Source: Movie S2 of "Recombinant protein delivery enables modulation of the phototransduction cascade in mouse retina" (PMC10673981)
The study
The authors test whether the recombinant human protein GCAP1, a regulator of the photoreceptor enzyme guanylate cyclase 1 (GC1), can be delivered to cells and to mouse retina, either free in solution or packed in liposomes. To follow it, they label it with the far-red dye CF640R.

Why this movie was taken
It is a control for the labelled-protein experiments, using the small dye (about 832 Da) alone, with no protein and no liposomes. The cells are a stable HEK293 line (cGFP) expressing eGFP and human GC1 from the same promoter, so eGFP is in the cytosol. Green is eGFP; red is assigned to free CF640R (100 µl of 140 µM added). The medium was not replaced during imaging and contains phenol red, which can also fluoresce red. Live confocal imaging, 488 and 633 nm excitation, 40× objective, single merged panel; one frame every 30 min for 6 h, starting immediately after addition. No clock is printed. Scale bar 50 µm.

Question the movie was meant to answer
Where is the red signal relative to the green cells over 6 h, and does its distribution change?

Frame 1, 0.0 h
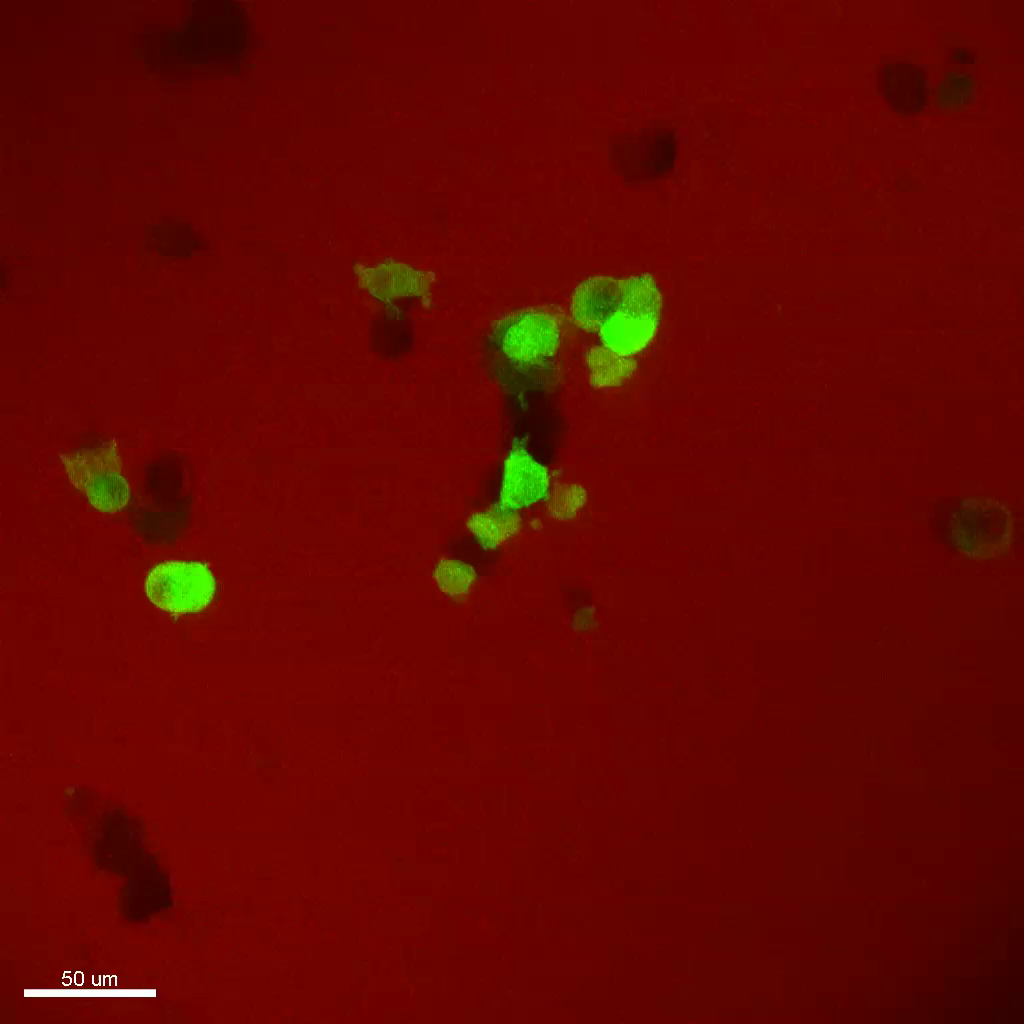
These HEK293 cells make eGFP, which fills the cytosol and marks cell bodies, and human GC1, a membrane enzyme that converts GTP to cGMP. In photoreceptors GCAP1 tunes GC1 according to Ca2+, but no GCAP1 is present here. The experiment asks what the dye does without its protein cargo. The barrier is the plasma membrane: polar, sulfonated dyes of this type generally cross lipid bilayers poorly, so any uptake would probably go through fluid-phase endocytosis and appear as puncta, whereas a leaky, dying cell would fill diffusely.

Just after addition, the extracellular medium carries a nearly uniform red signal, from CF640R with a possible phenol red contribution. Cells with little or no visible eGFP stand out as dark silhouettes against it, so at least these cells largely exclude the signal. eGFP varies widely between cells, from very bright to faint, probably reflecting unequal expression and focal depth. Some cells are rounded, while others are angular with short projections, suggesting uneven attachment. Several dimmer eGFP cells look mixed in the merge; dye in medium above or below them could explain this, so it is not evidence of entry. No distinct red puncta are evident inside cells, and this sets the baseline.

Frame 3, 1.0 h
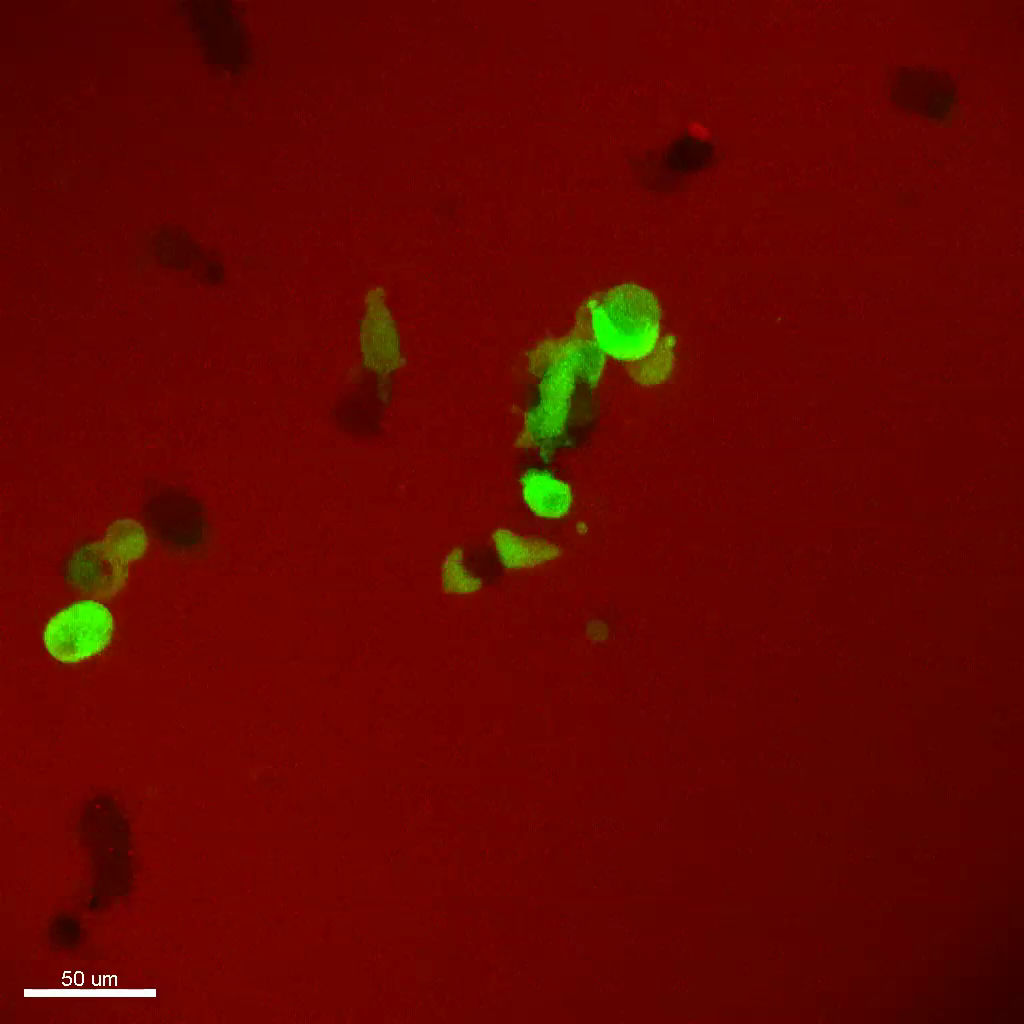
The plasma membranes of most cells are still holding the dye out after an hour: the weakly eGFP-expressing cells remain dark against evenly labelled medium, with no progressive filling. One exception is a compact signal, brighter than the medium, at the edge of one dark cell. It was barely detectable at 0.5 h and is clear now, while the adjoining cell body stays dark. Dye has therefore concentrated locally, probably in a damaged fragment or bleb, or on sticky debris; an endocytic compartment is possible but less likely, because the patch is several micrometres across and peripheral. A few much smaller specks now lie over the lowest group of dark cells; they could be endocytic vesicles or particles on the surface.

The cells themselves are active. A dim eGFP cell changes from angular to spindle-shaped, extending a process to its dark neighbour, and the central cells regroup, which suggests working actin and adhesion. The very bright oval cell shifts about 40 µm, fast for HEK293 crawling, so it is probably loosely attached and drifting. The faint rounded cell at the far side has left the focal plane or field.

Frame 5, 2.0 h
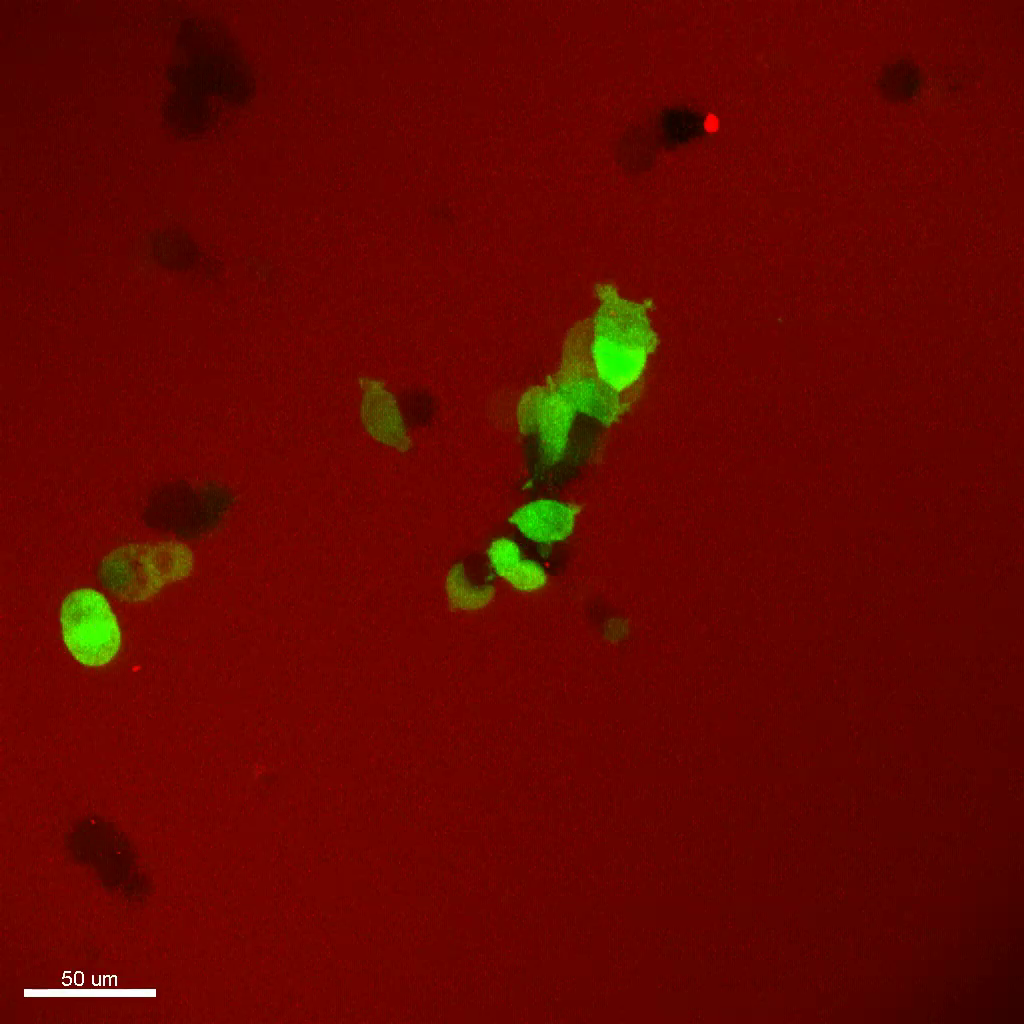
The plasma membranes still bar bulk entry of the dye at 2 h: cells with little eGFP stay dark against medium whose signal is unchanged. The compact dye-rich body has become brighter and rounder. It stood about 5 µm off its dark cell at 1.5 h and touches that cell again at 2 h, while the cell's interior stays dark. A body that comes and goes like this is outside the cell, probably a fragment or debris that binds dye.

A different signal appears in the eGFP-positive cell above the brightest one: a dye-bright spot about 2 µm across, clear at 1.5 h and still within the cell's outline at 2 h although the cell has changed shape. It could be an endosome or a particle stuck to the surface, and one optical plane cannot decide. Specks over the lowest dark group also persist. Another bright speck lies free of any cell.

The cells keep remodelling their cortex and adhesions. The spindle-shaped cell rounds up by 1.5 h, then elongates again beside its dark neighbour, and the cell above the brightest one puts out blunt protrusions. The wedge becomes two rounded lobes, but it already held a brighter and a dimmer part at 0 to 1 h, so two abutting cells are likelier than a division.

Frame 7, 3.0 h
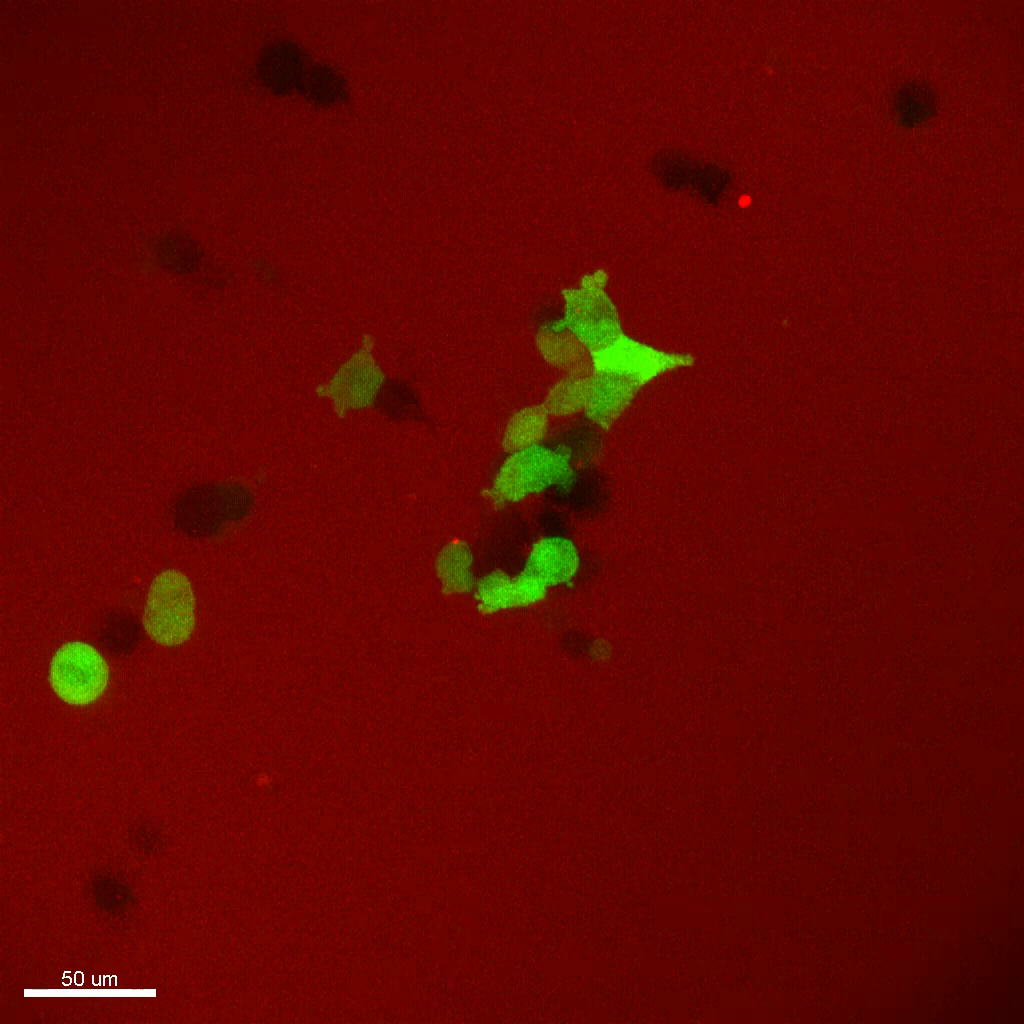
The plasma membranes still keep the bulk dye out at 3 h: cells with little eGFP stay dark, and the medium's signal is essentially unchanged. The compact dye-rich body, about 5 µm across, was touching its dark cell at 2 h but stands 6 to 9 µm away at 2.5 and 3 h. This argues against an endocytic compartment in that cell and favours shed material or debris that binds dye. The small spot in the eGFP-positive cell above the brightest one behaves differently: it stays within that cell as the cell stretches and bends, so it is either internal or firmly bound to the surface. A new speck sits at the rim of a dim eGFP cell; it could be adsorbed or an early vesicle. The lowest dark group has largely left view, so its specks can no longer be followed.

The cells are spreading, which indicates working actin and adhesion. The brightest cell goes from rounded to triangular, then pulls out a long tapered process, probably anchored at its tip. The spindle-shaped cell becomes multipolar. The very bright oval cell, which had moved 15 µm or more between frames, shifts only about 3 µm from 2.5 to 3 h and rounds, as if it has caught hold. The two-lobed body flattens against the cell above it, with no split visible.

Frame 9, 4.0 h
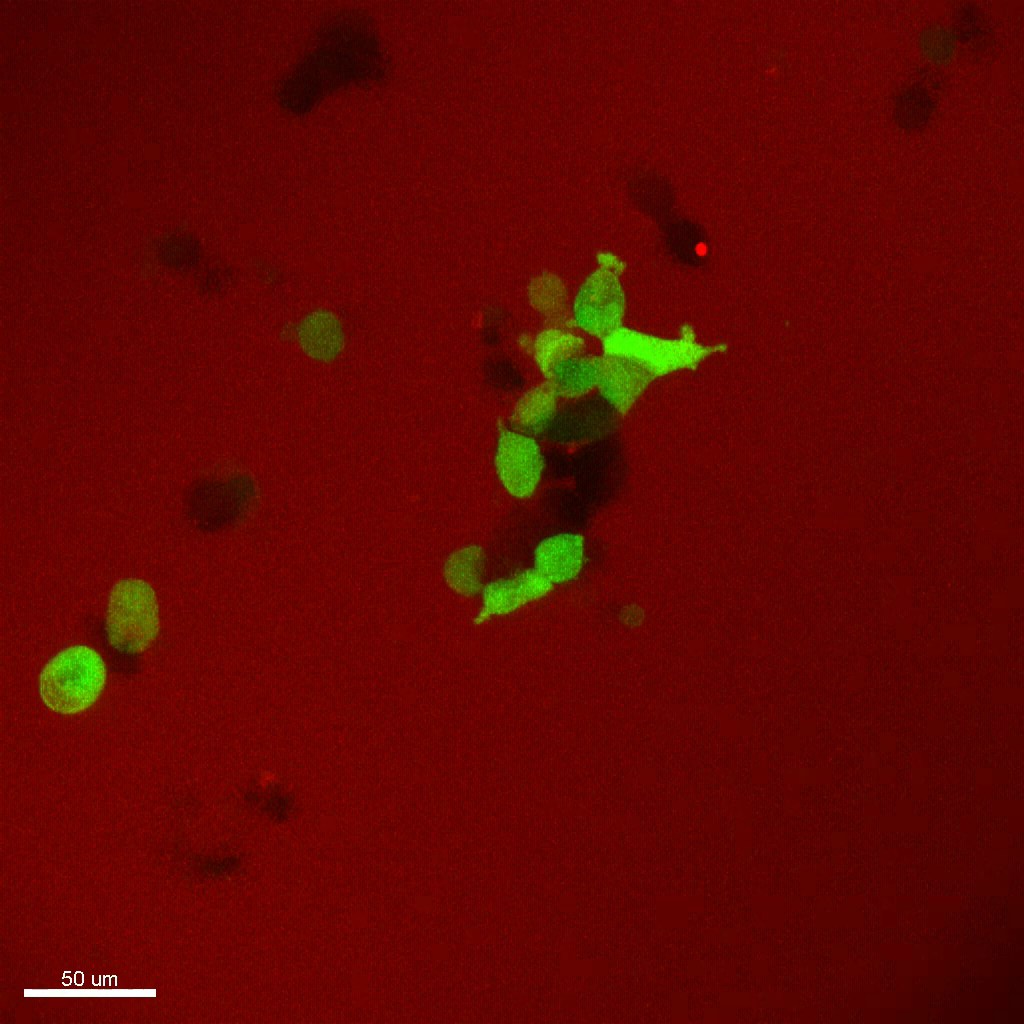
The plasma membranes still keep the bulk dye out at 4 h. A weakly eGFP-positive cell in the cluster has widened into a lens shape yet carries only about 40% of the medium's signal. Most signal between the dark cells fits medium in the gaps, but one spot in a cleft is brighter than the medium by 4 h, so dye has gathered on something there, probably trapped debris.

The compact dye-rich body, separate at 3.0 h, meets the rim of its dark cell by 3.5 h and now overlaps it. Both moved the same way, so it may be tethered or recaptured. It could lie above or below the cell or be newly engulfed; the earlier separation rules out a permanently internal compartment, but not uptake since. The spot in the eGFP-positive cell above the brightest one is still there, now through more than two hours of shape change. The speck on the rim of the dim eGFP cell has gone by 3.5 h, when a smaller one lies in the gap beside that cell, and neither is left at 4 h.

The multipolar cell withdraws its processes and is round by 3.5 h, while its dark neighbour disappears from view. Loss of adhesion or mitotic rounding could explain this, but no division is visible. The brightest cell instead lengthens its process and adds a side projection, so it still appears anchored.

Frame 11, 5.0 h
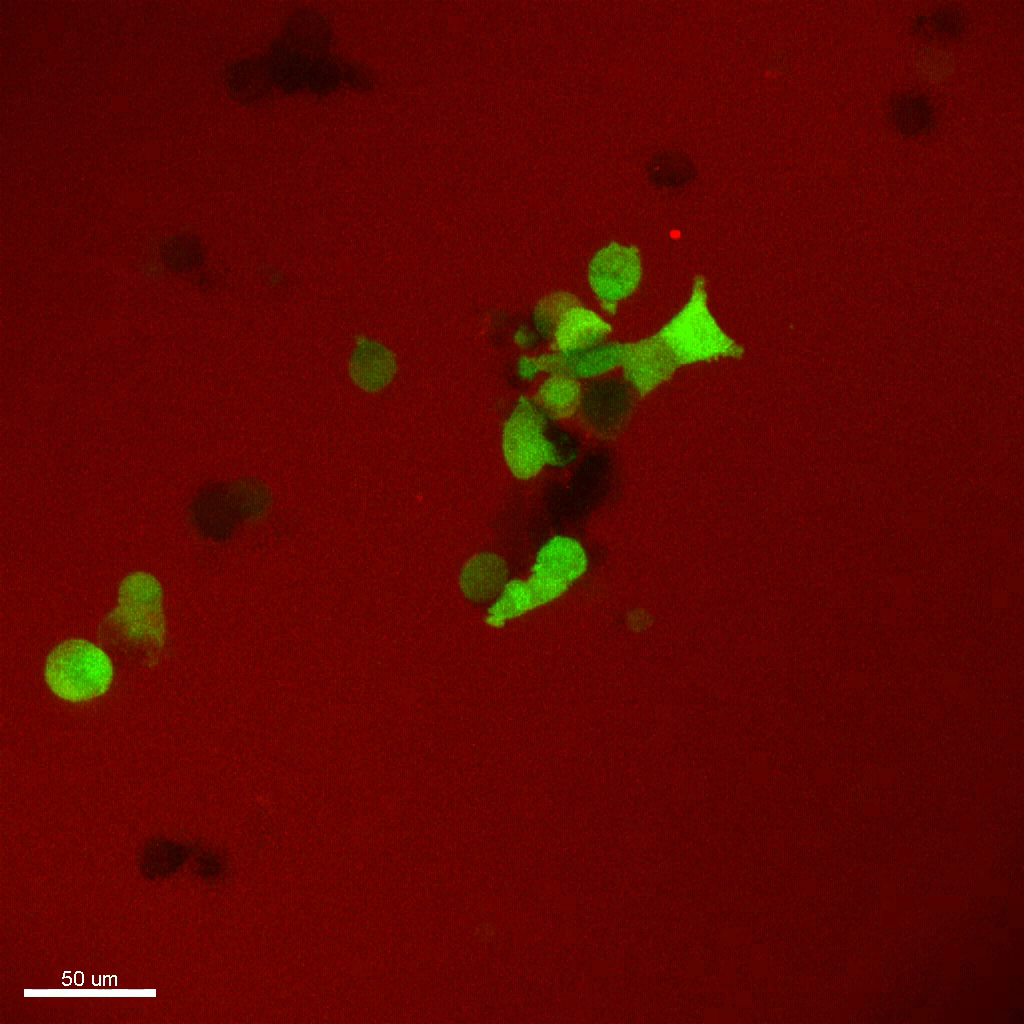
The plasma membranes still keep out the bulk dye at 5 h. The lens-shaped, weakly eGFP-positive cell rounds up, yet still carries only about 40% of the medium's signal, so its shape change brings no visible leak. The dim cell beside the bright oval one becomes two-lobed by 4.5 h, and by 5 h its lower lobe has less eGFP and looks mixed with the dye. This is not good evidence of a new leak: the whole cell already read at about 90% or more of the medium's level at 3 to 4 h, as expected if only a thin slice of it lies in the focal plane. A thin or overlapping edge is therefore the likelier reading, though local damage is not excluded.

The compact dye-rich body has left its dark cell by 4.5 h and sits about 15 µm away at 5 h. This makes the uptake I left open at 4 h unlikely; it was probably lying against the cell. The small spot in the eGFP-positive cell above the brightest one has faded to below the medium's level but stays with the cell as it rounds.

Remodelling continues. The brightest cell shortens its long process while its side projection grows, becoming triangular, as if shifting anchorage. The cell above it rounds and pulls away, and a cell lower in the cluster extends a thin eGFP-filled rim around a dark neighbour, which also excludes dye.

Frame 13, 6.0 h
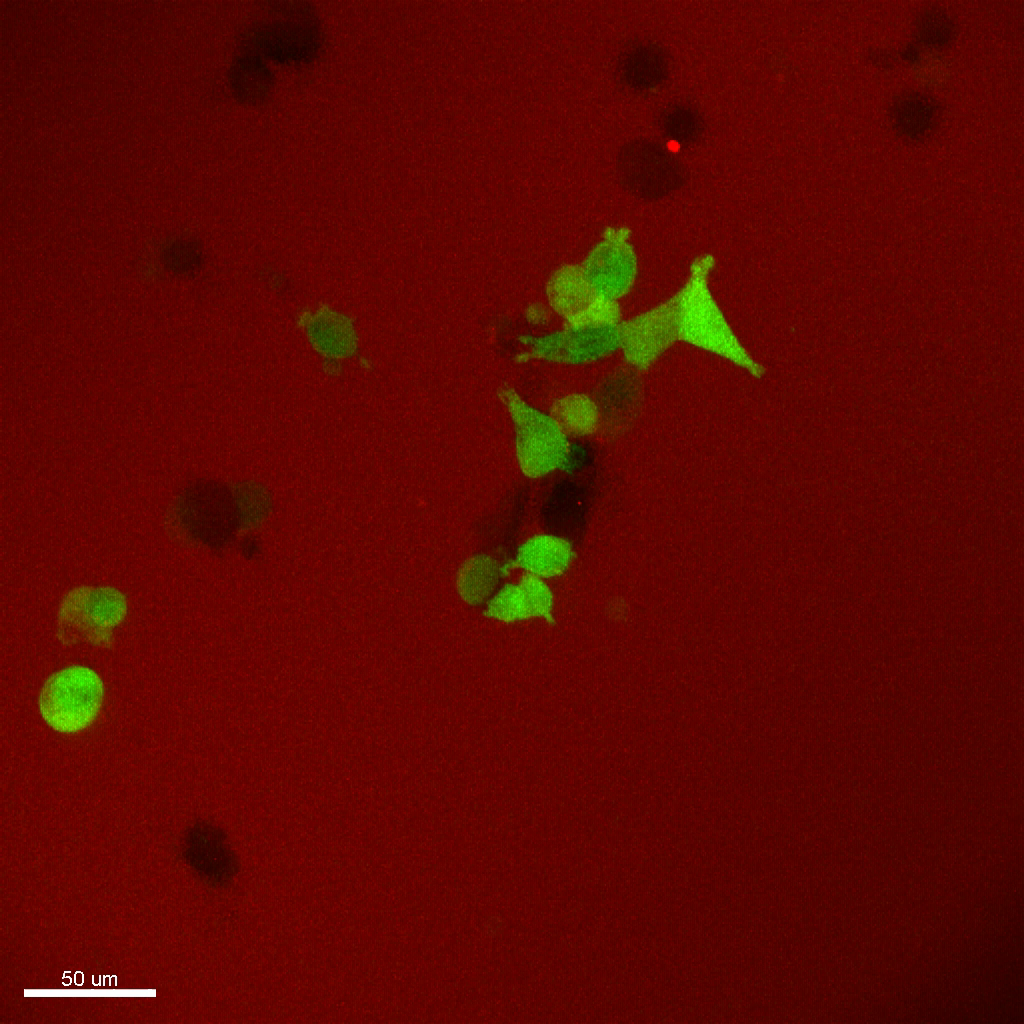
The plasma membranes still exclude bulk dye at 6 h, so the signal remains overwhelmingly extracellular, as expected if the free dye cannot cross the bilayer. The weakly eGFP-positive cell in the cluster brightens from about 40% to 60-65% of the medium's level at its centre, while its eGFP holds steady. A late leak is possible, but a cell tilting or moving partly out of the focal plane would look the same. A tiny speck over a dark cell at 5.5 and 6 h could be an endosome or surface particle. The spot in the eGFP-positive cell above the brightest one remains, dimmer, after 4.5 h of travelling with that cell, which makes it the best candidate for internal dye. There is no widespread punctate uptake.

The compact dye-rich body moves about 40 µm by 5.5 h, then comes to lie against dark cells, as loose debris would. The dim cell beside the bright oval one stays eGFP-poor along its lower edge at 5.5 h; at 6 h a compact, eGFP-rich round body that excludes dye lies against a dimmer, ragged part. Two overlapping cells would give this, but the ragged part could be damaged.

The cells keep remodelling. The brightest cell lengthens a process, the detached cell rejoins the cluster, and an isolated round cell puts out several protrusions. Lowest in the cluster, the upper cell of the bright chain lifts away by 5.5 h and the two-lobed body stays behind. These were already separate bodies at 2 h, so neighbours are parting rather than a cell dividing.

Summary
The plasma membrane is the main barrier here. Polar, sulfonated dyes generally cross lipid bilayers poorly; adding sulfonates to far-red rhodamines keeps them out of living cells [PMC9346974]. Without a protein or liposome carrier, entry would probably need endocytosis or membrane damage. From 0.0 to 6.0 h the medium keeps a nearly even red signal, falling only about 8%, and weakly eGFP-expressing cells remain dark against it, so most membranes stay intact to the dye. One weakly eGFP-positive cell in the cluster rises from about 40% to 60-65% of the medium's level at 6.0 h with its eGFP unchanged, through a late leak or focus loss. A compact dye-rich body, clear from 1.0 h, repeatedly touches and leaves dark cells, which fits debris better than an endosome. One spot of about 2 µm stays with a single eGFP-positive cell from 1.5 to 6.0 h. Other specks are sparse and show no general build-up.

The cells meanwhile change shape. The brightest cell is tapered by 3.0 h, triangular at 5.0 h and elongated at 6.0 h, while others alternate between round and spread, implying working actin and adhesion. The movie carries no readout of GC1 activity.

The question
The red signal is overwhelmingly outside the cells, and its overall distribution does not visibly change over 6 h. The movie shows this clearly for bulk dye: dark silhouettes persist throughout, the deepest at about a third of the medium's level to the end. It answers only partly for trace uptake. The spot that travels with one eGFP cell, and a speck over a dark cell at 5.5 and 6.0 h, could be vesicles or surface particles, and one optical plane cannot place them. Bright spots are nevertheless rare. In the paper's movie of the same cell line with labelled GCAP1, roughly a hundred stand out over the medium by 2 h, many beside or over cells and many free, against about half a dozen here by the same criterion. The medium is displayed dimmer in that movie, so the ratio is approximate, and many of those spots may be protein aggregates rather than uptake. Phenol red may contribute to the medium's signal, and there is no dye-free comparison here. High extracellular background could also hide faint endosomes, so low-level endocytosis is not excluded.

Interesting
First, several cells in this stable line show little or no eGFP yet exclude dye (0.0–6.0 h). Intact membranes argue against simple leakage of eGFP; silencing of the construct is possible, and GC1 could then be missing too. Dark cells also appear in the same line treated with labelled GCAP1, so free dye is not their cause. Confidence is moderate, because focal depth also matters. Test: z-stacks, a nuclear stain and GC1 immunostaining.

Second, two kinds of dye concentrate differently. The compact body of about 5–7 µm (1.0–6.0 h) moves up to 40 µm between frames and could be a dead-cell fragment exposing dye-binding protein, or a dye aggregate. The 2 µm spot instead keeps to one eGFP cell for 4.5 h while fading, so it is internal or firmly bound. Mobility of the first and cell association of the second are certain; their identities are not. Test: annexin V and DNA stains for the body, z-stacks with an endosome marker and a dye washout for the spot, plus dye in cell-free medium.

Third, the bright two-lobed body at 2.0 h looks like a dividing cell but probably is not. A brighter and a dimmer part are already side by side at 0.0–1.0 h, and the cell that separates by 5.5 h was a distinct neighbour at 2.0 h. Abutting and parting neighbours explain this with moderate confidence, since identities are uncertain between frames. Test: a histone marker imaged every few minutes.

